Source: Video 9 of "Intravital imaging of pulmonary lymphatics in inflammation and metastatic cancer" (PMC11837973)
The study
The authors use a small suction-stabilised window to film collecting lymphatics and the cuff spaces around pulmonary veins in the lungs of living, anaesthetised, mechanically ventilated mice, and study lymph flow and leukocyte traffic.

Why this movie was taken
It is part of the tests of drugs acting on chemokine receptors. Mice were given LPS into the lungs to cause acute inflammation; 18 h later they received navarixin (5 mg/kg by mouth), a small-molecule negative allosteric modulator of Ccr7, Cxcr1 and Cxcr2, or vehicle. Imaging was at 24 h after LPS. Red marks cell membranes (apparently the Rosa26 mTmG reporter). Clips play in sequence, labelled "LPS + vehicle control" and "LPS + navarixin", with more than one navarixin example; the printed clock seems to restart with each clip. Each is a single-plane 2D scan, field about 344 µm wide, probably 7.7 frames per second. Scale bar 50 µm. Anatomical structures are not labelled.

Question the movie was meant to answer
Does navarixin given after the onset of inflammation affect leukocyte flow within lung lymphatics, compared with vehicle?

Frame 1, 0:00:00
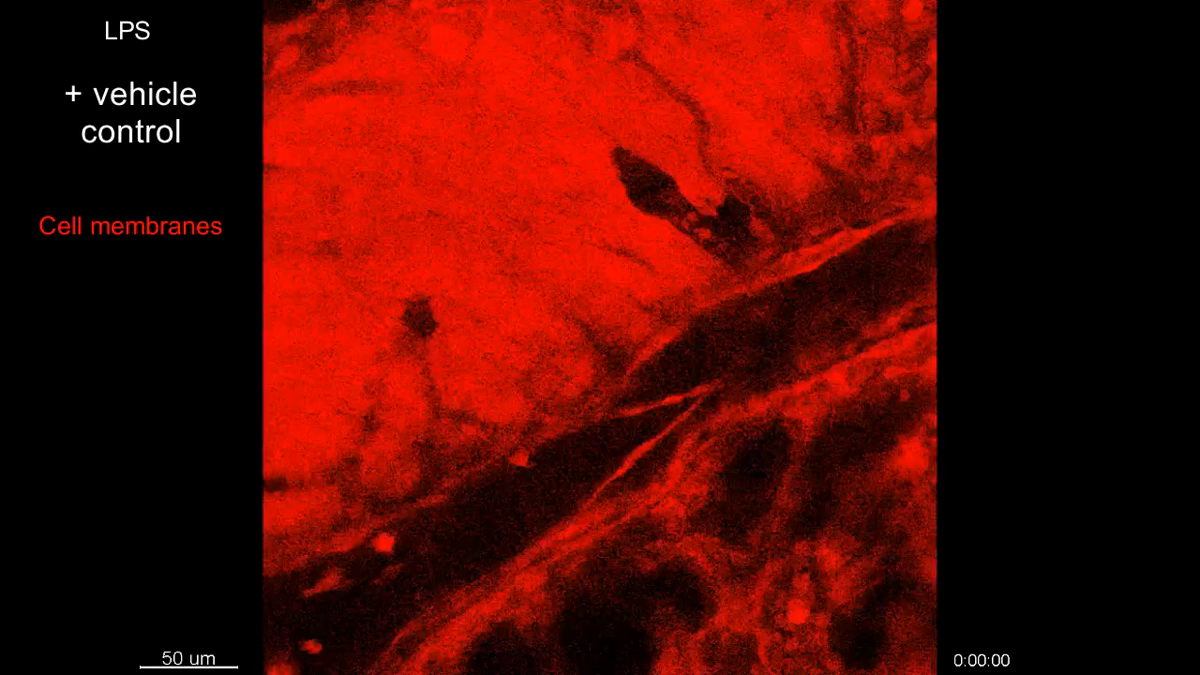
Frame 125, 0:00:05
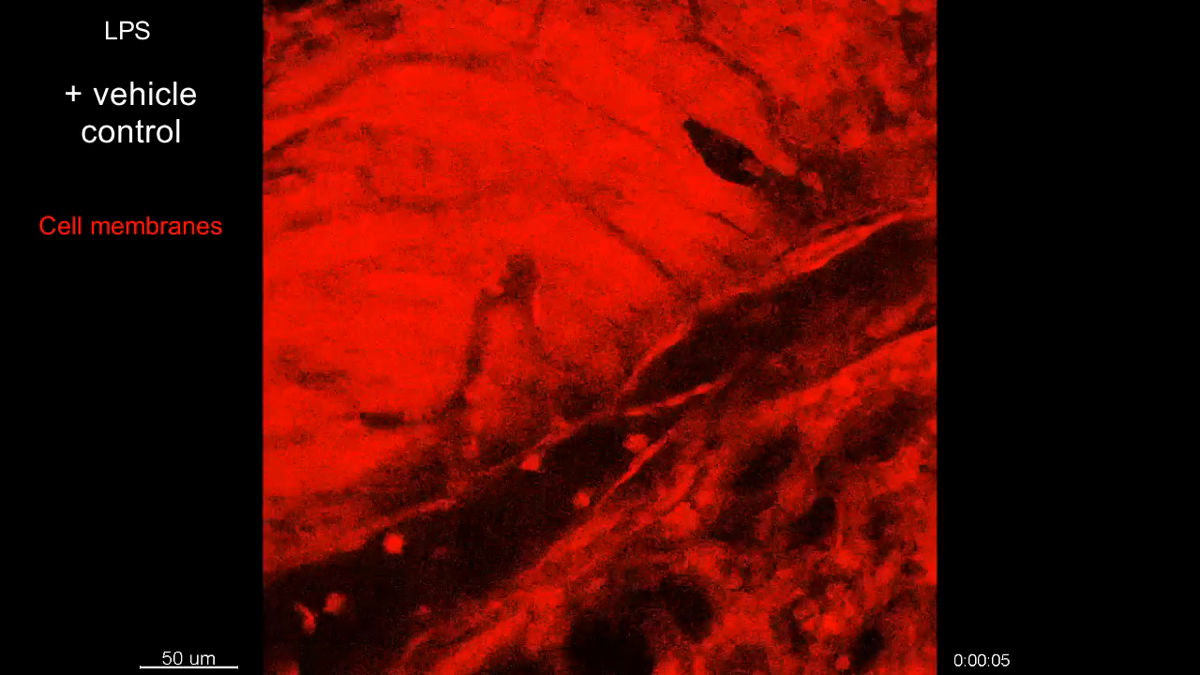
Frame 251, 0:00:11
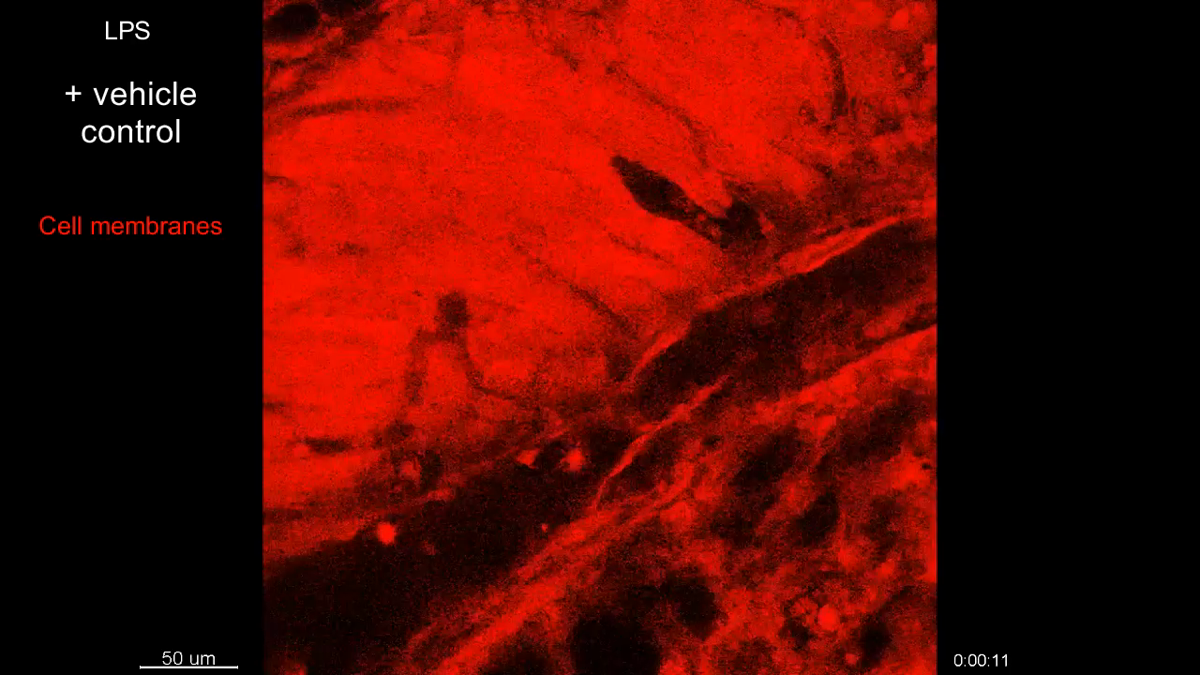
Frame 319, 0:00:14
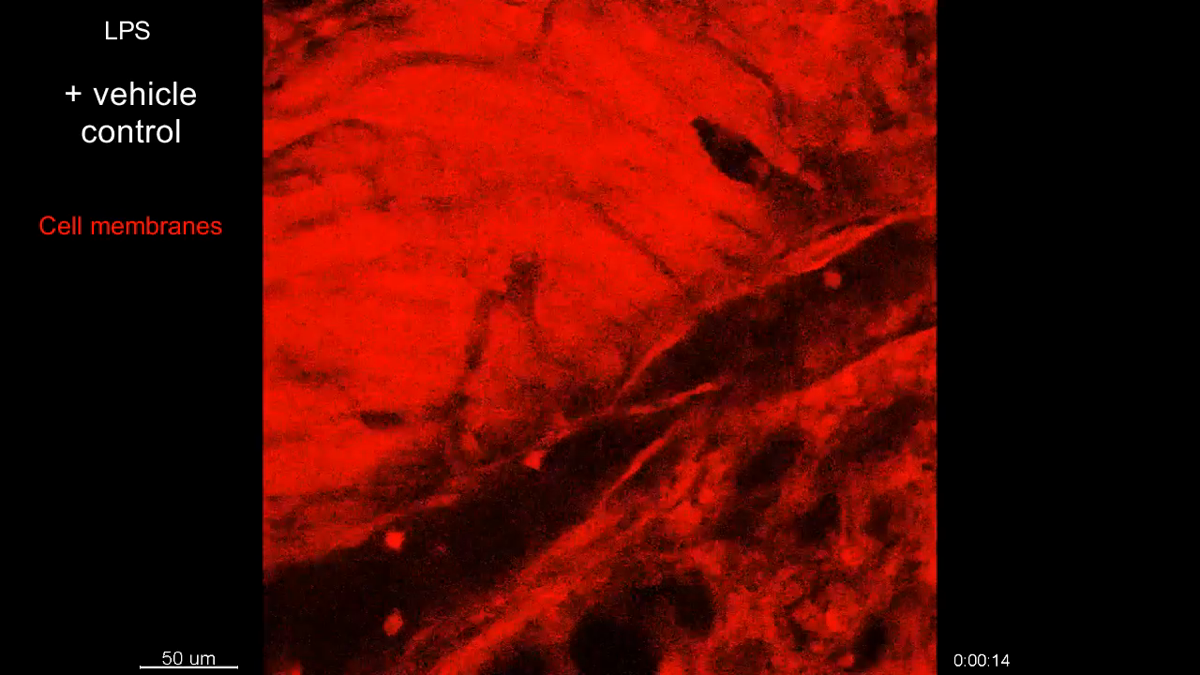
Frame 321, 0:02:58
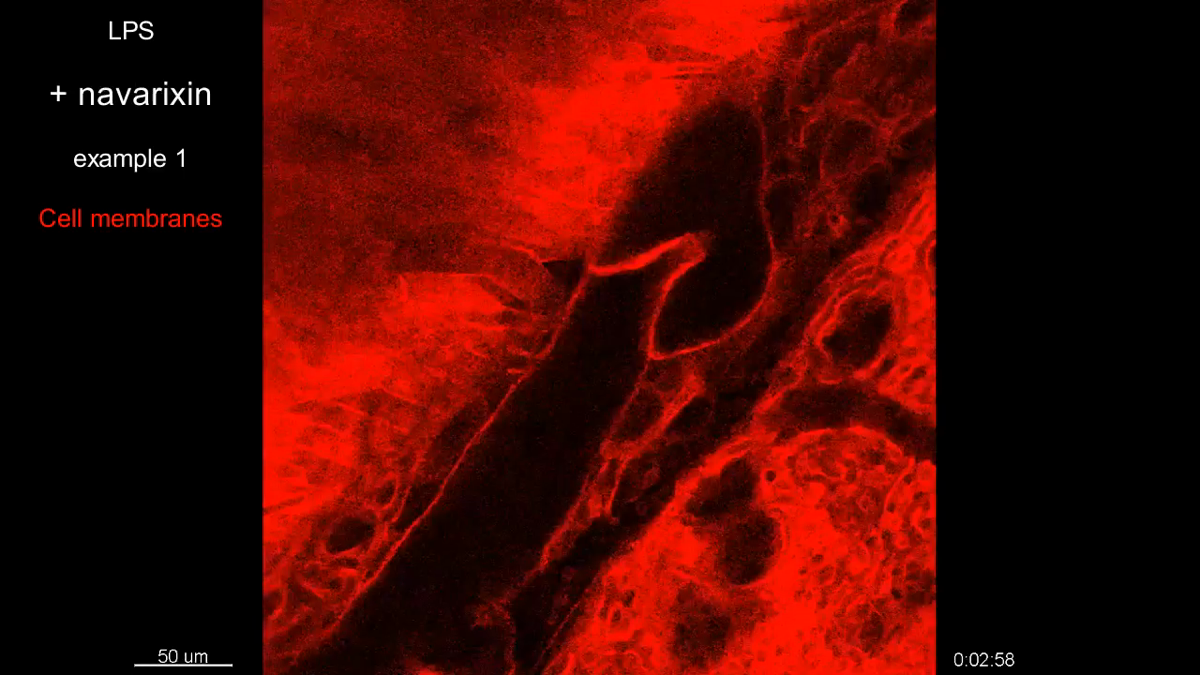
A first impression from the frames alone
Valves look tighter when neighbouring airspaces look larger. In the sampled vehicle frames the leaflets tend to meet when the adjacent airspaces look large (1, 28, 168, 224, 251) and part when they look smaller (84, 112, 252). In example 1, long leaflet contact tends to accompany one large, blurred airspace (392, 445, 531, 569, 615), and tip-only contact accompanies two smaller, sharper ones (336, 559, 643). If apparent size tracks inflation, each inflation may load these valves shut and each deflation may let them open. The breathing link was already noted; the shared direction in two vessels is new. Blurred airspaces mean the focal plane also changes, so this is suggestive only.

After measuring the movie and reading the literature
Lung lymph valves rarely part when airspaces look largest
In film clips of two inflamed mouse lungs, lymph valve leaflets were apart in only 2 of 70 images with the largest-looking airspaces, but tightness did not simply follow airspace size, a healthy lung showed the opposite, and moving focus could explain part of it.

Collecting lymphatics around lung veins typically lack muscle, so what opens their valves matters. The first reader suggested that in two LPS-inflamed lungs, one given vehicle and one navarixin, leaflets close when neighbouring airspaces look large, as if each inflation shut the valve. The decisive tests, airway pressure and z-stacks at fixed depth, do not exist for this movie, so cause is untested.

I removed repeated frames and measured airspace area and leaflet shape in every unique image. Airspaces cycle regularly, at about 106 per minute by the printed clock. Valves share that rhythm, strongly in navarixin example 1 (69% of leaflet-bend variance) and weakly in vehicle (about 14%), where other rhythms matter as much.

The proposed direction survives only in part. Parted leaflets are scarce in the third of images with the largest airspaces: 0 of 36 in vehicle and 2 of 34 in example 1, against 19 of 71 and 22 of 67 in the rest. These cut-offs were set after seeing the data, and small and middle thirds do not differ. Tightness does not track size: in example 1 the same-image correlation is nil and contact peaks about a quarter cycle from peak area; in vehicle it is weak and zero lag is not special. With barely two images per breath in example 1, lead and lag cannot be told apart. Vehicle frames 168, 224 and 251 do not have large airspaces, and 251 and 252 are one acquired image.

Other movies do not settle it. In Video 2 (LPS, higher tidal volume) leaflets lie together at the largest-airspace phases, but they part soon after, at middling to fairly large area, and tracking was imperfect. In the healthy lung of Video 1 the valve is closed when the lower airspace looks smaller (rho -0.78), the reverse. Apparent airspace size may not equal inflation.

Focus is a real confound: tissue sharpness falls as airspace area rises in both clips, and in vehicle the 'parted' class is partly the lower leaflet leaving the plane. Focus alone is unlikely to explain example 1 or Video 2, where sharp leaflets change shape.

The paper already reports ventilation-synchronous valves in healthy lungs, asynchronous valves after LPS, and motion artefacts; Fig. 5 shows leukocyte flow only. I found no valve state by inflation phase there or in searches. Conclusion: breath-locking is seen in these two clips, strongly in one; 'inflation shuts the valve' is undetermined.

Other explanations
1. Inflation loads the valve shut, deflation releases it (the reader's reading). For: parted images 0/36 and 2/34 in the largest-area third; Video 2 leaflets together at phases 6 and 0; control valve open through most of the displayed ventilator pause, although Fig. 2C shows open then closed. Against: no same-image correlation in example 1; parted counts do not differ between small and middle thirds in either clip; control reversed; Video 2's second shape component has larger area in partly parted than tip-contact images (25,947 against 23,617 pixels); area may be depth. About 20%.

2. Pure focal-plane artefact. For: sharpness covaries with area; vehicle 'parted' class is truncation of one leaflet in the plane. Against: whole leaflet shape changes with sharp walls in example 1 and Video 2; paper reports real opening and closing. About 7%.

3. Heartbeat or spontaneous lymph surges drive the valves, breathing only modulates. For: vehicle gap power at 0.29-0.31 cycles/image equals or exceeds the breathing line (heart identity inferred by aliasing); paper reports valve activity during pauses after LPS. Against: 69% breathing-locked in example 1. About 3% as sole cause, a likely contributor in vehicle.

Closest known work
Nearest, opened: PMC11837973 (source). Same valves and ventilation coupling; it gives no inflation phase or leaflet-contact measure and calls LPS valves asynchronous. Left as new: breath-locked leaflet contact in one LPS + navarixin clip, and scarce partings at largest apparent airspace in two LPS clips.
PMC11430110 (preprint, opened at passages): same claims.
PMC7763507 (review, opened at passages): the passages returned were its reference list, citing pressure in rat subpleural lymphatics during spontaneous or mechanical ventilation and cardiogenic oscillations in diaphragmatic lymphatics; titles only, and neither names valve leaflets in lung collectors.
PMC6650476 (valve simulations, abstract only): says lymphatic valves are open at rest; self-contracting vessels, not ventilated lung.
Five searches showed no report of pulmonary valve state by inflation phase.

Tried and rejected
Skeleton contact length in example 1 failed visual validation (tip and junction misplaced), as did lower-leaflet x-position; replaced by upper-leaflet bend. Unregistered components in Video 2 captured drift; replaced by template tracking, whose score fell to 0.45 and hit the search border in some images, so Video 2 is qualitative. Vehicle mid-leaflet gap misreads a wide V meeting at its tip as open, and image 113 as closed, so leaflet reach was added; the reach tracker can follow the upper leaflet once merged and counts a few merged images as truncated. A check assigned frames 28 and 112 to the preceding image; corrected from a check. Cell velocity was not measured.

